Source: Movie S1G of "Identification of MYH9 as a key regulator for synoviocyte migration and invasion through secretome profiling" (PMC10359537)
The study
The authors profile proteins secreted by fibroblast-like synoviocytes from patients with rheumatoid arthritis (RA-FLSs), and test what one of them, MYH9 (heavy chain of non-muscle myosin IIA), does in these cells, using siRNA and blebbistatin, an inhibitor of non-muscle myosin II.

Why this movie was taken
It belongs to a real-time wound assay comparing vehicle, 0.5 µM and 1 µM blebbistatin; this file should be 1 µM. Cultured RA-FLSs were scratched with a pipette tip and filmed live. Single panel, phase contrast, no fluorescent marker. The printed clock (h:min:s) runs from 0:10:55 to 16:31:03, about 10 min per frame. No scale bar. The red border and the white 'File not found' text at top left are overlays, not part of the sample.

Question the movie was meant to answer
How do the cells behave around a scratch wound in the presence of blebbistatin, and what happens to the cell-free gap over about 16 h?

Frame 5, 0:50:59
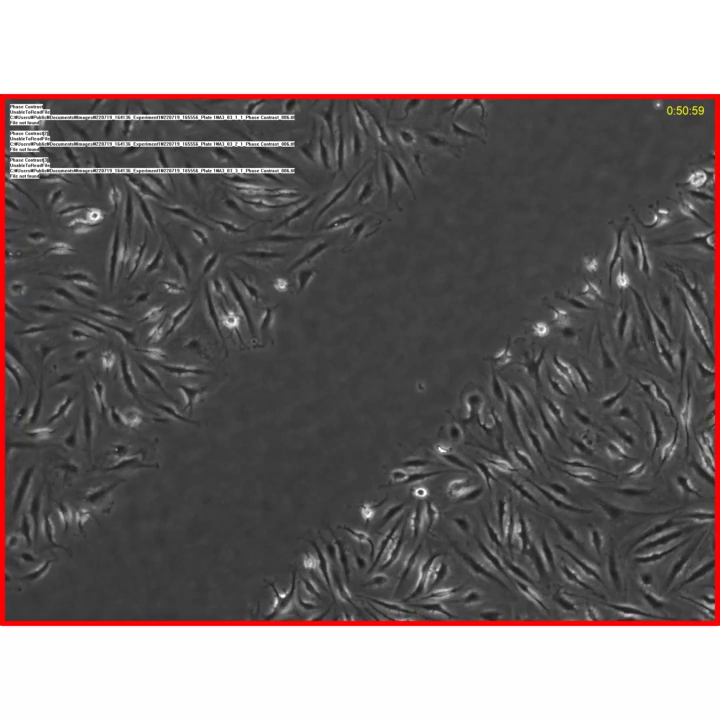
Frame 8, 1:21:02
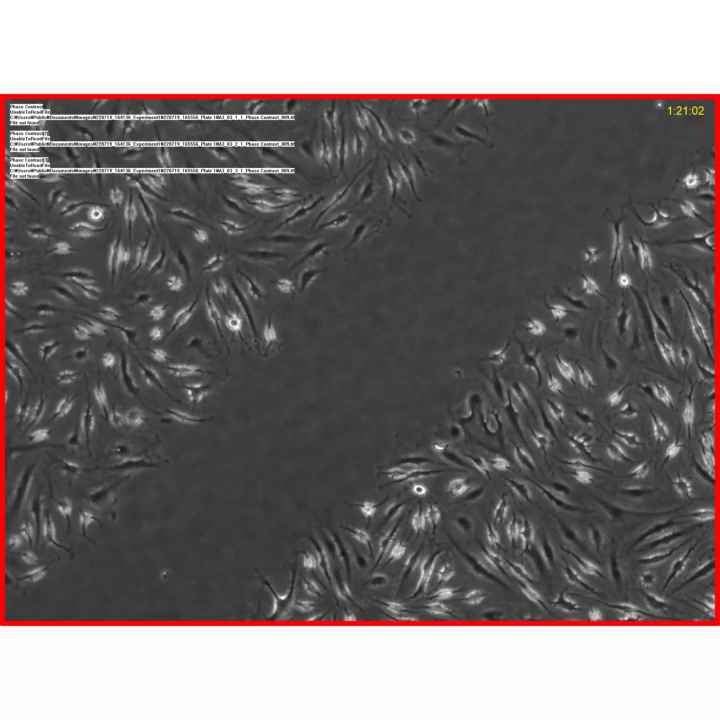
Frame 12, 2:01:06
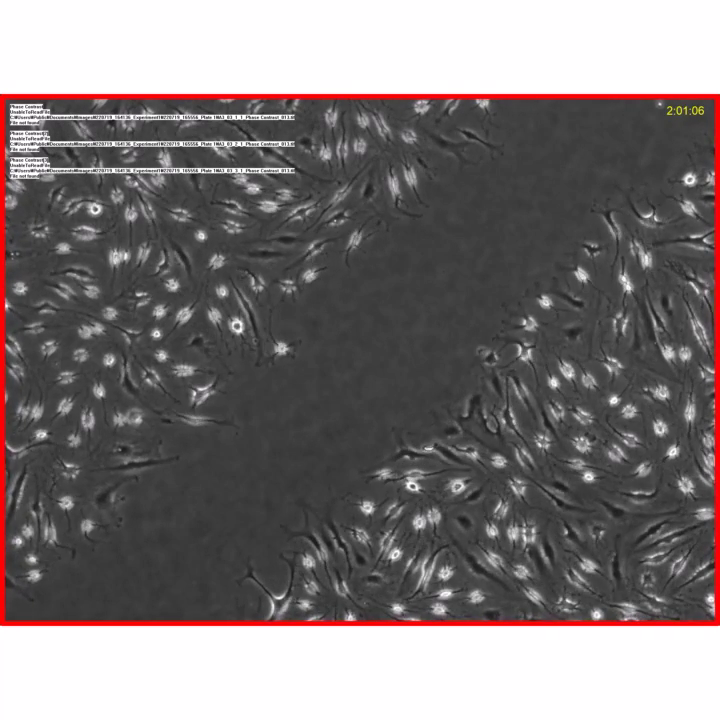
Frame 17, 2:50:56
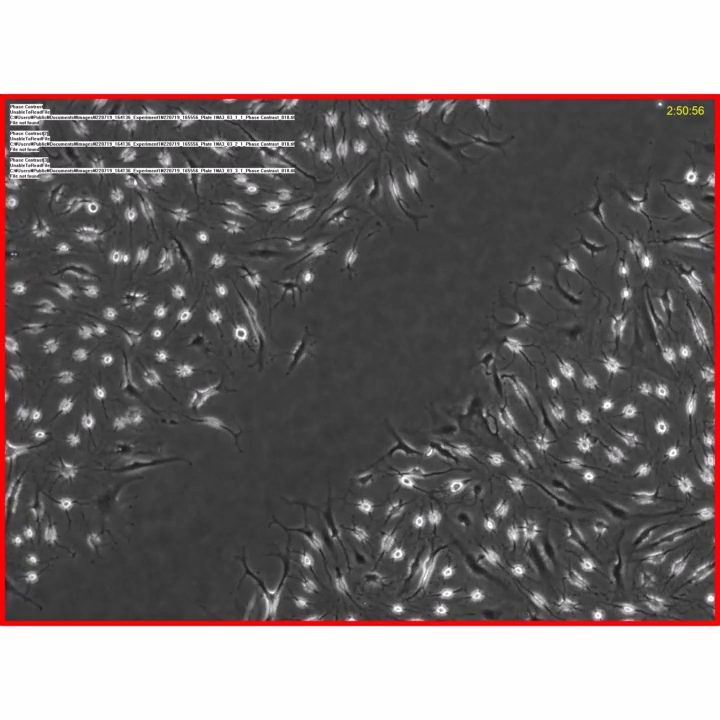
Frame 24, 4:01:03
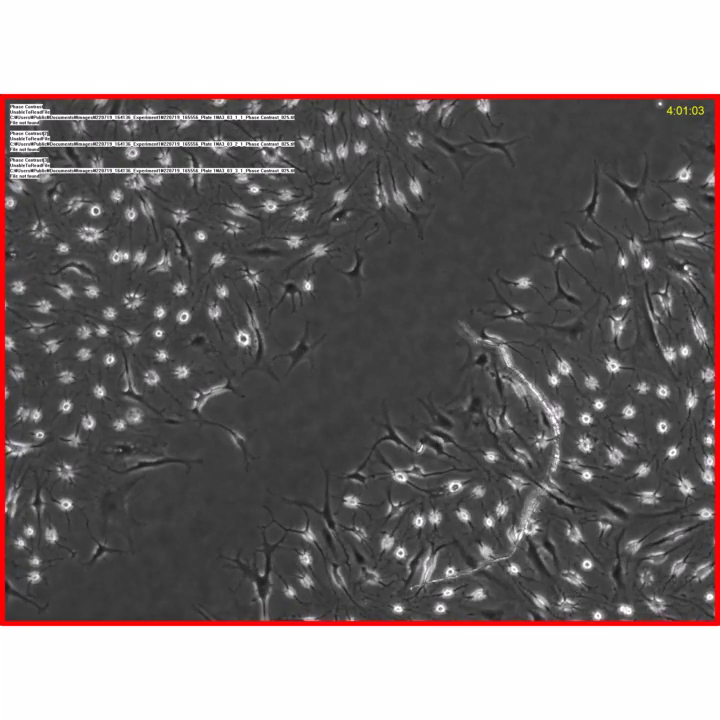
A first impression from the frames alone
A whole-culture, reversible stellation of synoviocytes, which could be relaxation rather than contraction. Seen: within about 2.5 h most flat spindles become compact, phase-bright bodies on thin, dark, still-anchored processes, then flatten again over the next hours. According to the notes, the presumed vehicle well does the same, so blebbistatin is not required. The notes favour a contractile stress response. The opposite also fits: collapse of the cytoplasm around processes that stay extended resembles the stellate shape that cultured fibroblasts take when RhoA signalling falls or cAMP rises. From general knowledge, not from this movie, synovial cells become stellate in response to prostaglandins. A medium change that removed serum LPA, or prostaglandin released by handling, could therefore trigger it. If so, every well in the assay began in an altered contractile state, which could hide a myosin effect during the fastest phase of closure.

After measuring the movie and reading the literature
Scratched synoviocyte sheets briefly collapse into starbursts
In three of three wells filmed on one plate, including the presumed untreated control, many joint-lining fibroblasts drew in to bright starbursts within about two hours and mostly flattened again over the following hours; the shape change is real and does not need the drug, but its cause, and whether the cells were pulling or relaxing, was not tested.

What could not be tested comes first: the trigger and the mechanical state. No movie has an unscratched or unfed well, a temperature or pH record, or a contractility marker.

What is seen is solid. In the presumed 1 µM blebbistatin well, flat spindles thicken from frame 4-6, and by frame 12-20 the sheet is full of compact bright bodies on thin, dark, often radial processes. Bright area rises about fivefold and bright bodies from 36 to about 225, falling to 74 by frame 60. Recovery is incomplete: 79 bodies remain at the end. The cells can be watched changing shape against a steady background, so it is not focus or exposure.

The same happens, at the same time, in 3 of 3 wells, including the presumed vehicle, so blebbistatin is not needed. Burned-in paths show one plate and one run: one event, not three. In 3 of 3 opened siRNA-series movies there is no mass collapse, though those films have lower contrast and other medium.

Margin cells half-recover first in 3 of 3 wells (about 4.2-4.5 h against 6.2-9.0 h), while onset shows no wound gradient. Weaker collapse near the wound is significant by tile in two wells, not in the main movie, and migration out of the fixed bands may exaggerate early recovery. A bath-wide trigger with faster re-spreading in open space fits, but is inferred.

Relaxation or contraction is undecided. The shape resembles stellation, known in rheumatoid synovial cells alongside prostaglandin production (PMC5977557), but retraction fibres would look alike. Failure of low-dose blebbistatin to block collapse is weak evidence. Both triggers proposed by the first reader meet contrary evidence: collapse occurs in 5% FBS, not 1% FBS, against LPA withdrawal; and two IL-1β movies lack it, against prostaglandin. Cytokine, transfection and perhaps donor differ, so neither is excluded. One observation leans to contraction: Fig S4B shows fewer bright bodies at 9 h with 1 µM drug, as do the movies, but peak counts do not differ.

The paper prints bright bodies at 9 h in Fig S4B without comment and does not show the 2-4 h peak in the panels I viewed.

The assay warning is partly fair: this plate starts from a changing shape state. It does not erase the reported order of closure, already vehicle > 0.5 > 1 µM at 3 h (26.5, 24.9, 18.6%). Wider starting gaps in the drug wells are a lead only.

Overall: a real, uncommented, drug-independent transient on one plate, probably handling- or medium-related; cause and mechanism untested.

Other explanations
Items 1-4 are possible triggers within the handling/medium account and overlap; figures are rough shares, inferred.
1. Relaxation through loss of serum LPA. For: stellate shape. Against: collapse in 3 of 3 wells with 5% FBS, none in 3 of 3 movies with 1% FBS, opposite to serum withdrawal; but prior serum, cytokine and transfection are not matched. About 10%.
2. Relaxation through prostaglandin/cAMP. For: stellate RA synoviocytes accompany PGE2 production in Dayer's review; more collapse in denser tiles, 3 of 3 wells; about 1 h delay. Against: two negative movies (S1A, S1C by file order) contain IL-1β, which should raise PGE2. About 25%.
3. Active contraction to fresh serum. For: occurs in the higher-serum medium; printed Fig S4B shows fewer bright bodies at 9 h with 1 µM blebbistatin. Against: serum-evoked contraction normally takes minutes, not 1-2 h (established knowledge); peak count not lower with blebbistatin. About 30%.
4. Temperature, pH or CO2 equilibration. For: same plate, same clock, reversible. Against: supp004 background drifts early (median 80 to 109 to 61; warm-up or condensation is my inference) without collapse. About 30%.
5. Blebbistatin or its phototoxicity as cause: the presumed vehicle well does the same. Under 3%.
6. Focus, exposure or display artefact: cell shape changes seen directly, background steady, three wells. Under 2%.
7. Mitotic rounding: late doublets only. Under 2% as main cause.

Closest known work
Nearest opened: PMC5977557 (passages read). Dayer's review describes 'adherent stellate fibroblast-like cells' in rheumatoid synovial culture and says mononuclear cell factor (IL-1) restores PGE2 and collagenase production 'along with the stellate aspect'. Same: stellate shape, same cell type. Differs: driven by a cytokine; no synchronous transient after scratch and medium change. Left as new: only the timed, drug-independent, mostly reversible course in 3 wells of one plate.
PMC10359537 (source, opened): prints bright bodies at 9 h, no comment.
PMC4766498 (not opened, abstract only): Rho-kinase inhibitor or PDGF pulses move fibroblast edges; different cell and time scale.
PMC5702485 (not opened, abstract only): LPA acts through Rho kinase in RA synoviocytes; the abstract seen concerns chemokines.
Nine searches returned no report of this transient; most returned off-topic papers and older prostaglandin-stellation work is largely outside the open set, so absence is weak evidence.

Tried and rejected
Wave from the wound: no onset gradient in 3 of 3 wells. Graded blebbistatin effect on collapse: peaks 207/225/225; interior half-recovery 7.0, 9.0, 7.4 h for 0, 0.5, 1 µM, not monotonic; Fig S4B at 9 h does look lower at 1 µM (as do S1G bodies near 9 h, about 75 v 105-140), so a late effect is not excluded. Collapse hiding a myosin effect in early closure: not supported, as the presumed dose order is present by 2-3 h, though a larger hidden effect cannot be excluded. Side lead: initial gap wider in the drug wells (0.30, 0.34, 0.37 of the field); gap times percent closure gives about 0.22, 0.21, 0.19; the masks differ, one well each.
Negative control check: the fixed-threshold body count that finds the event in S1G and S1E (39 to 218, 22 to 185) gives no surge in S1A, C, D (40 to 11 to 33; 55 to 3 to 15; 25 to 3 to 8). The contrast-normalised version was noisy (75-161, without a surge except S1D 111 to 149 at frame 6) because those films have lower contrast; S1A gains a few bodies late. Process tips were judged by eye, not tracked.

